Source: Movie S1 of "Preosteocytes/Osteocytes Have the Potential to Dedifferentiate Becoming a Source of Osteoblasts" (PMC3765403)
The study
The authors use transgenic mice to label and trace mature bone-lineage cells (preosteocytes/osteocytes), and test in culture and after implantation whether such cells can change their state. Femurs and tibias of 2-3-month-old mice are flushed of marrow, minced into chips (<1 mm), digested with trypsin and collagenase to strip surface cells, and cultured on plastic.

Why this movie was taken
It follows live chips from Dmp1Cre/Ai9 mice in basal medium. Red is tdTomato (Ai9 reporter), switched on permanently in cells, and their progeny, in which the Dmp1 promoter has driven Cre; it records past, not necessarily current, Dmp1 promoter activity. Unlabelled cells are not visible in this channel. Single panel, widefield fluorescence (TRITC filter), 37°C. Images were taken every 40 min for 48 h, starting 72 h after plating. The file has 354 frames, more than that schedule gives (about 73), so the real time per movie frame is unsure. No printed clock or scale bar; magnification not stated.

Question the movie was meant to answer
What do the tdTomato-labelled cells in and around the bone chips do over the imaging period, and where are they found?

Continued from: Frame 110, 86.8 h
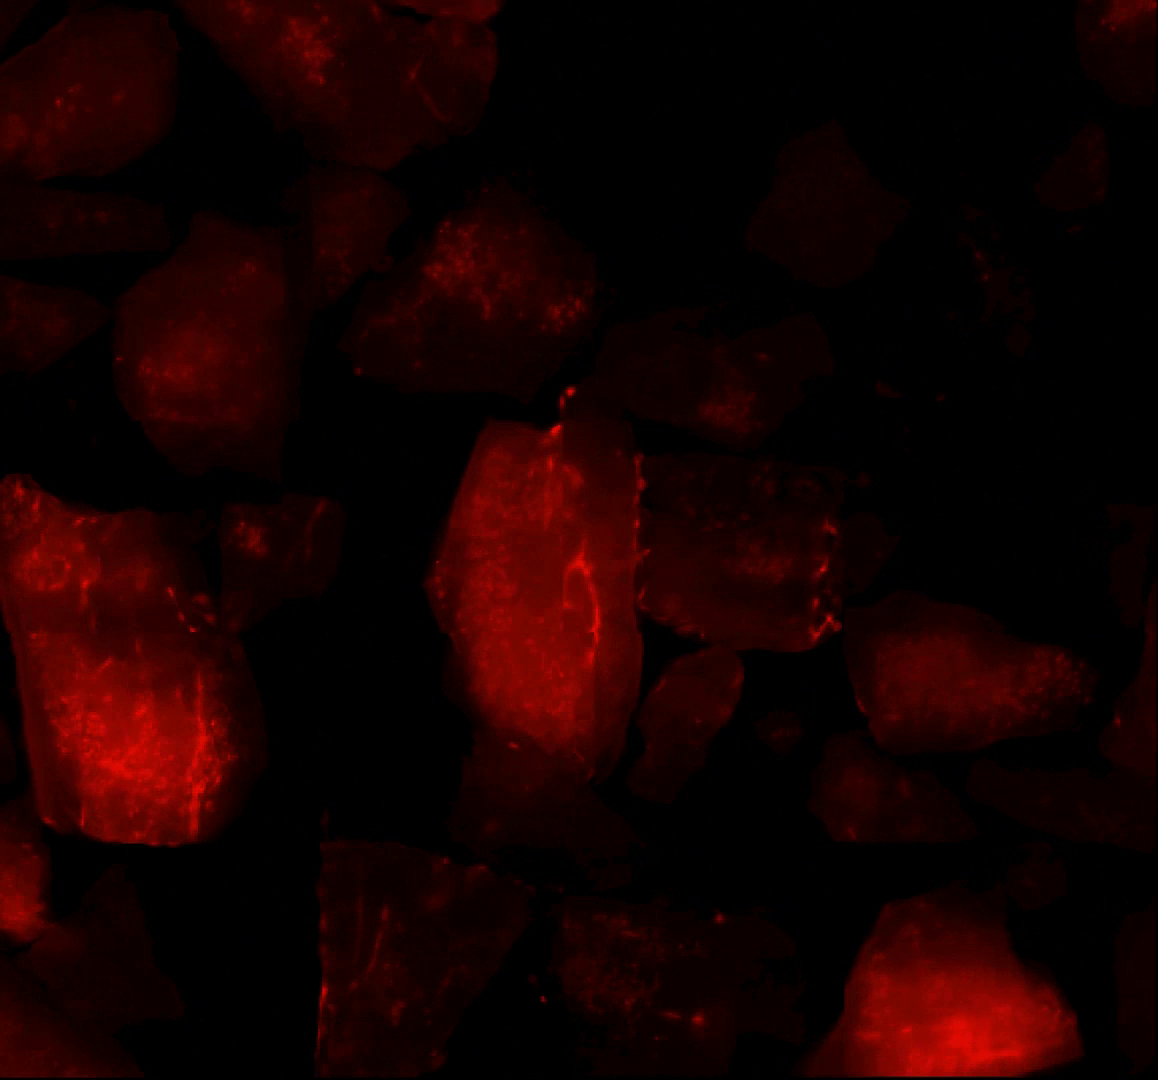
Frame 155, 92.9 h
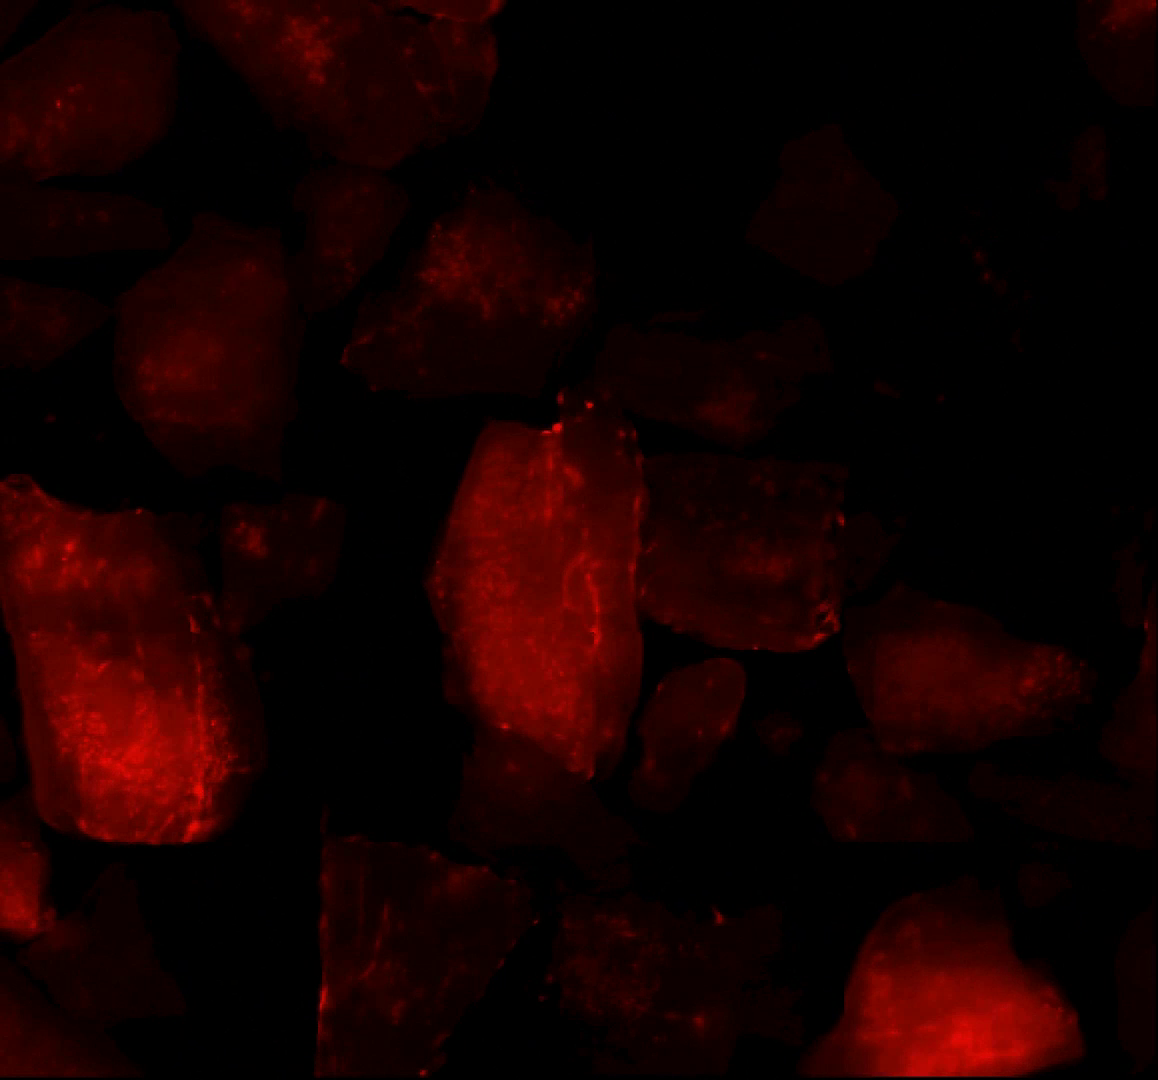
Labelled surface cells are redistributing over the bone and beginning to cross its edges, while most interior puncta stay in place. Beyond the large chip's flank, a body bulges past the rim at about 90 h, is joined to it by a narrow neck at 91.6 h and stands clear by 92.7 h, with no bone visible beneath it. At the wedge-shaped chip's upper corner, a compact body also lies beyond a thin labelled projection between about 87.5 and 90 h, before a continuous process occupies the corner again. These crossings support cells reaching out and probably stepping onto plastic, although their earlier routes through the bone are unseen.

On the squarish chip, the row on the cut edge thins out along its upper part, leaving labelled bodies mainly at the lower corner and along the adjoining edge. Crawling around the corner is the likely cause, though some cells may have shrunk, died or left focus. On the large chip, the slender cells from the former V turn and move down the flank, so their migration is not steadily directional.

The canal-like line in the central chip thins and becomes patchy while the surrounding bone stays bright, so its lining cells may be rearranging or shifting out of focus.

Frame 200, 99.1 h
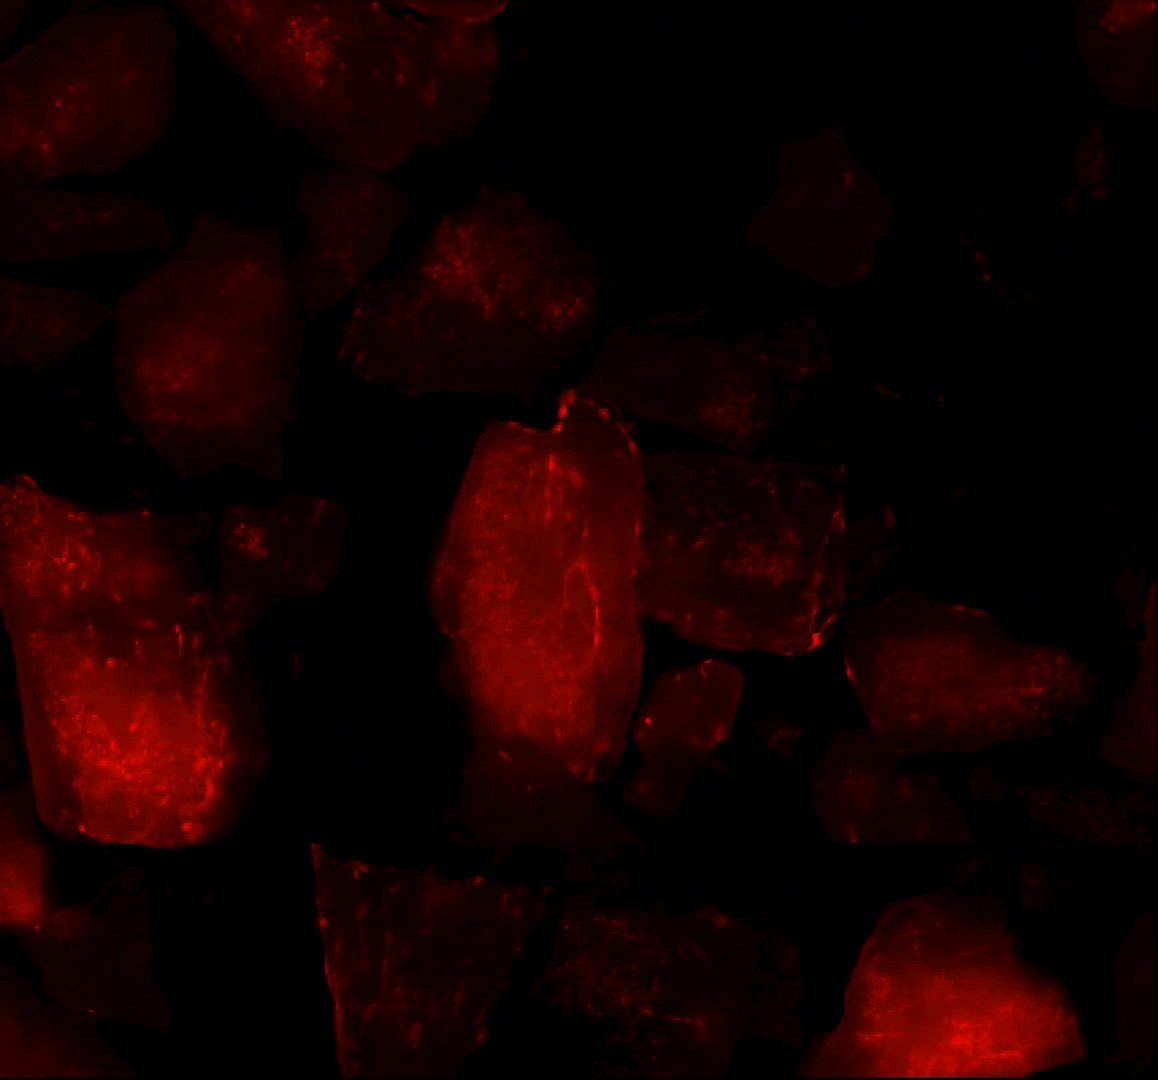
Labelled cells are now reaching the plastic as well as crawling over the bone. On the large chip's flank, a round bright cell flattens by about 93.5 h and lies just off the edge as a spindle at 93.8 h, then rounds up in the gap at about 95 h. The body that crossed nearby stands well away from the flank by about 97.7 h, and one in the open gap rounds and re-elongates around 98.4-99.1 h. About seven labelled bodies now lie in bone-free patches that held at most two at the start, and none is seen to divide. Their earlier origin, lacuna or surface, is unseen.

Across the large chip, small oval and spindle-shaped cells change place and orientation, including over the darker band between its two bright regions. I earlier treated the straight line on this chip as fixed, but it breaks into separate bodies by about 96 h and only partly re-forms, so it is probably a file of mobile cells along a groove or opened channel. At the central chip's upper end, separate bodies join into a chain tracing a dim bone rim, so those cells were probably crawling on bone.

The wedge-shaped chip rotates by about 10 degrees, through cell traction or passive drift, so its shifting puncta are not evidence of migration.

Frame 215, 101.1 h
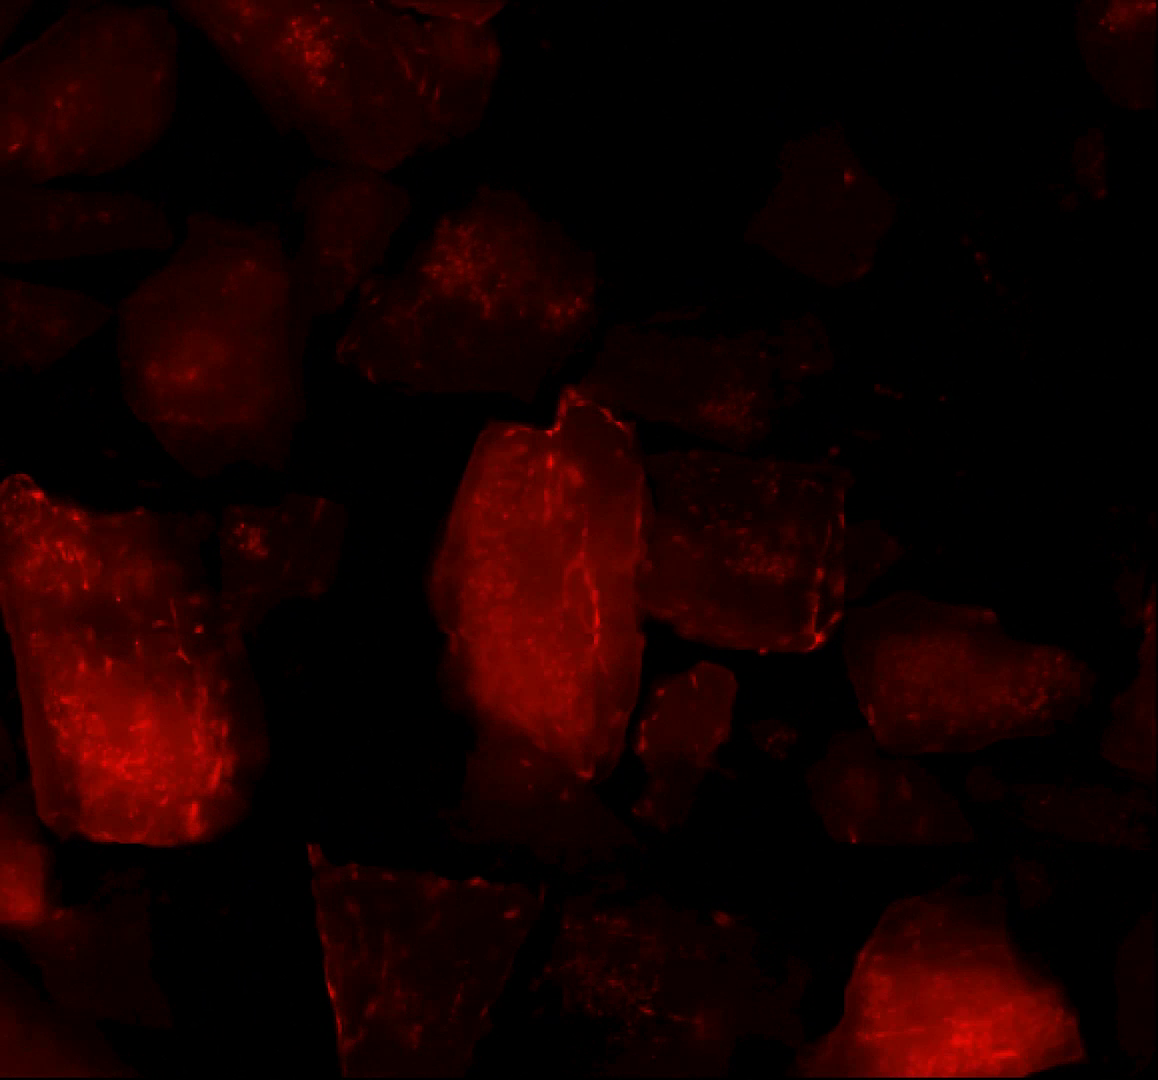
Labelled cells on exposed bone are repeating fast shape cycles while crawling, and others now occupy the plastic between chips. On the squarish chip's cut edge, the slender cells shorten into separate beads by about 99.7-100.4 h, then stretch back into thin lines by 101.1 h. Recovery this quick favours contraction and re-spreading by actin and myosin over death or division, and no cell is seen to split.

The faint bodies in the gap beside the large chip keep changing shape and place away from its edge, and about eleven bodies lie in bone-free patches, up from about seven at 99.1 h. Chips brighten slightly over the same interval, which may help reveal some of them.

On the large chip, spindles in the darker band keep shifting and turning, and a slender one now angles across its flank. At the central chip's notch, a compact body gives way to a short row along the adjoining rim, probably by spreading or the arrival of neighbours. The central canal-like line keeps its hooked course, so it probably follows a fixed channel even if the cells lining it shift. Clustered puncta in the puncta-rich chip hold their places, as expected for osteocytes confined in lacunae.

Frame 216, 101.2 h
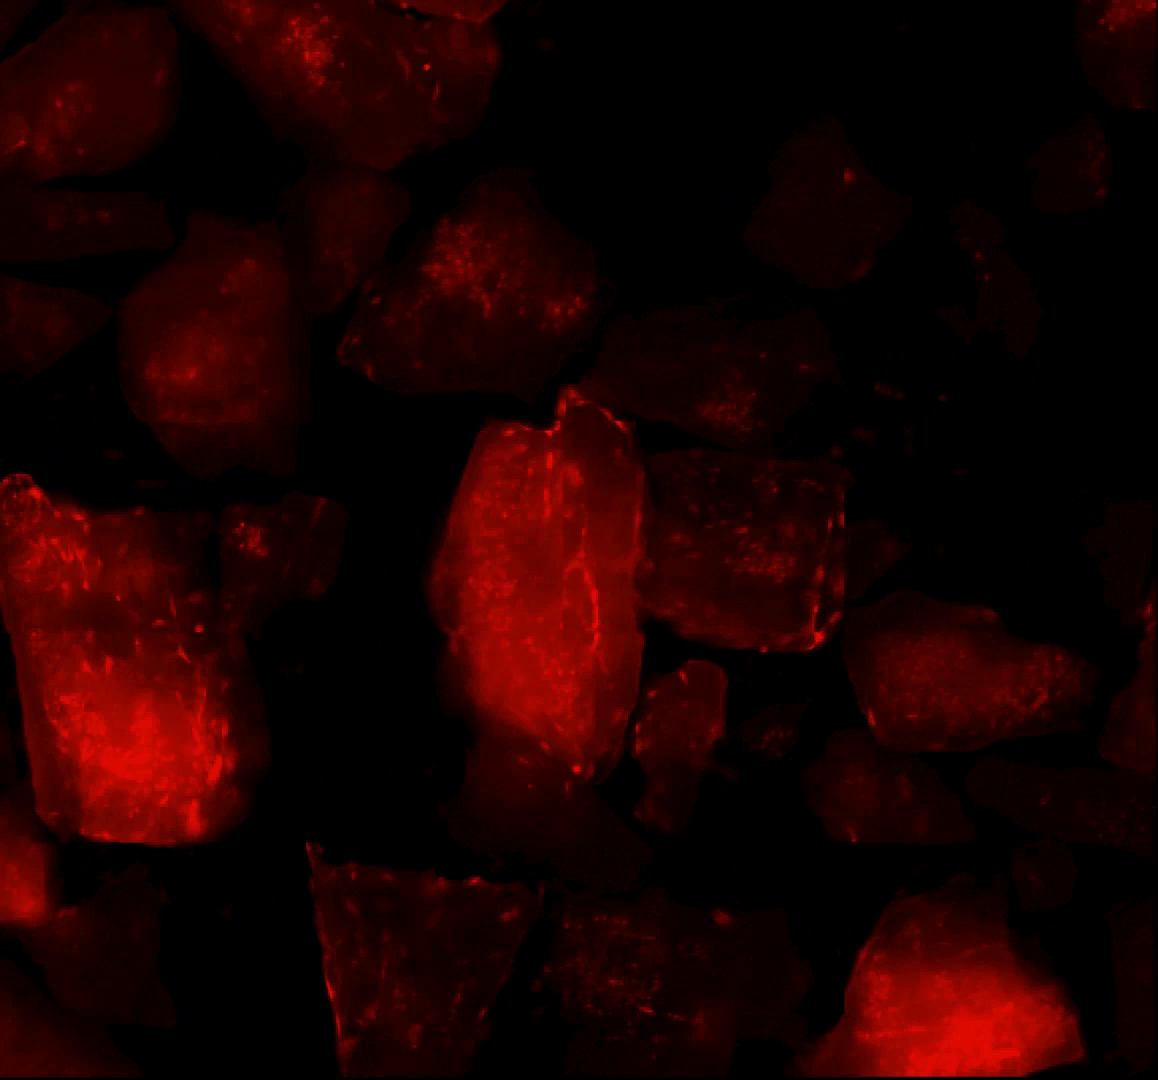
The labelled cells hardly moved over this single step. Spindles in the large chip's darker band, the stretched cells on the squarish chip's cut edge and the central canal-like strand all keep their places, and clustered interior puncta remain fixed, as expected of cells confined in lacunae. The possible exceptions are slanted spindles near the blunt end of the uppermost chip, which look fewer and more compact, and a brighter body at the central chip's lower tip. Both fit brief retraction or rearrangement, but one frame cannot establish either.

All the chips brighten together, even nearly unlabelled ones, so this is an illumination or exposure change, not new tdTomato. It does help locate cells: a short file of bodies that seemed to lie on open plastic, in the sparse area beyond the central chips, now proves to sit within a faint bone fragment. About thirteen other bodies remain in patches with no visible bone, including several in the gap above the large chip, two of them now elongated as attached cells would be. These are probably labelled cells on plastic.

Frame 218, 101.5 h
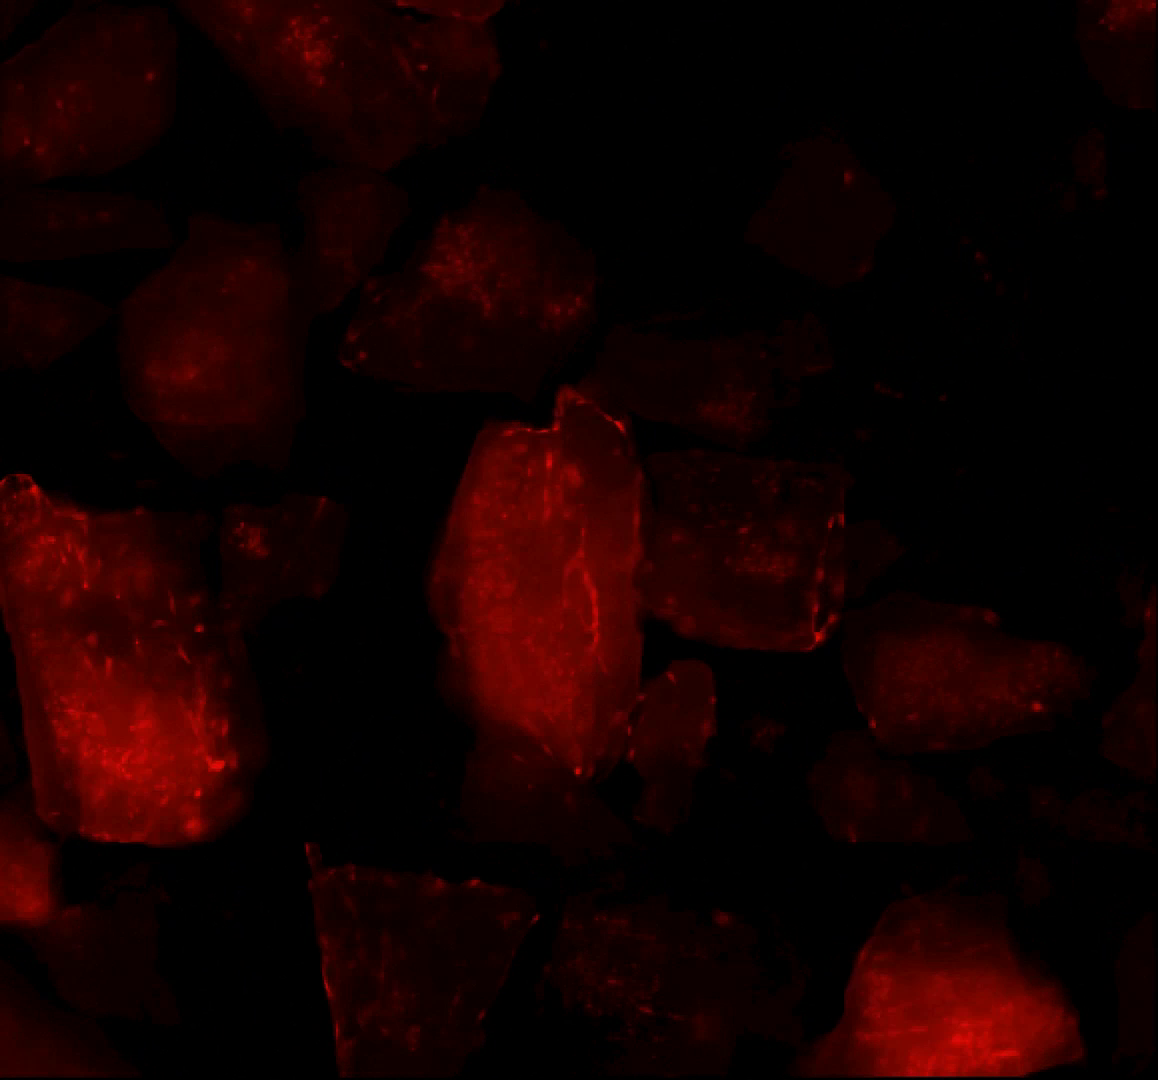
Labelled cells on exposed bone make small shape adjustments, with no detectable migration off the chips. On the large chip's flank, an elongated body becomes a shorter, angular one, while spindles in the darker band largely keep their places. On the squarish chip's cut edge, the thin outer line breaks into shorter segments while the lower inner file persists, probably another round of partial retraction by cells that stay attached. The central canal-like strand and the clustered puncta in the puncta-rich chip hold their patterns. The small elongated chip beside the central one shifts slightly, so its rim cells' changed positions are not evidence of crawling.

All chips dim together, reversing the recent brightening and confirming an illumination or exposure change, not loss of tdTomato. The faint fragment in the sparse area disappears again, leaving its file of cells looking free on plastic. Isolated bright bodies alone therefore cannot prove exit.

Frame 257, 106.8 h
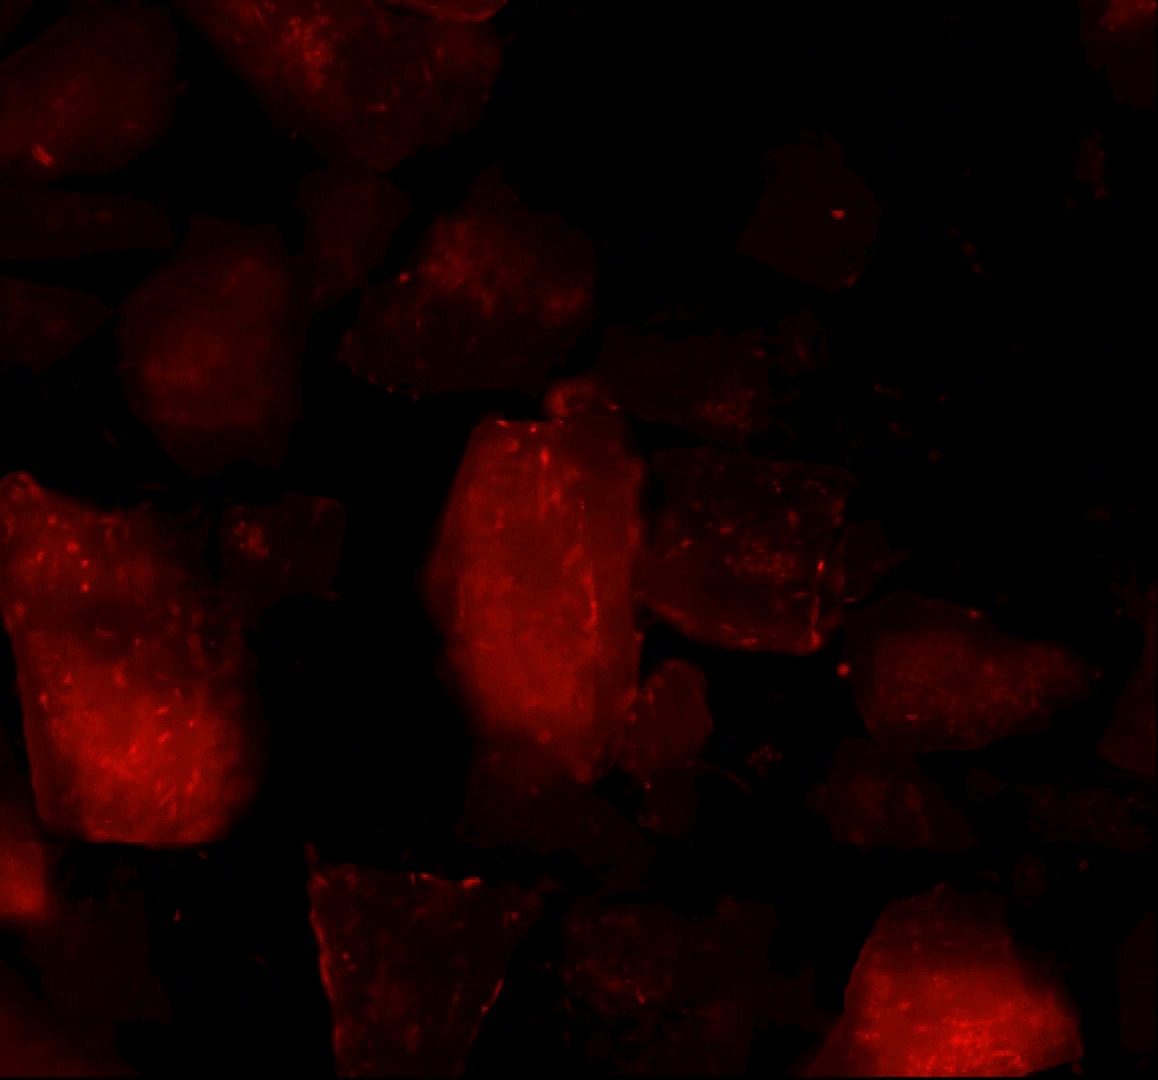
Labelled cells keep migrating over exposed bone, and one begins to leave it. At the lower corner of the small puncta-rich chip, a cell that sat inside the outline at 105 h reaches the rim by about 105.9 h and projects past it by 106.4 h. Slender bodies also appear in the gap below that chip and around the wedge-shaped chip, raising the number in bone-free patches to about thirteen. By about 106 h chip interiors and the canal-like strand blur, probably through a focus shift, which may have revealed some of these cells and makes interior fading poor evidence of cell loss.

On the large chip, cells in the darker band and along the flank shift and turn between about 102 and 105 h, forming short files that then scatter. On the squarish chip's cut edge, the thin spindles condense into a few shorter, thicker segments. On the tapered chip beside its lower corner, a flat cell on the rim rounds up into a bright sphere between about 105.6 and 106.5 h, as a detaching or pre-mitotic cell would.

At the central chip's notch, the peaked outline folds into a compact loop by about 103 h. Mineral would not curl this way, so it is probably a strand of cells or soft matrix, perhaps contracting.

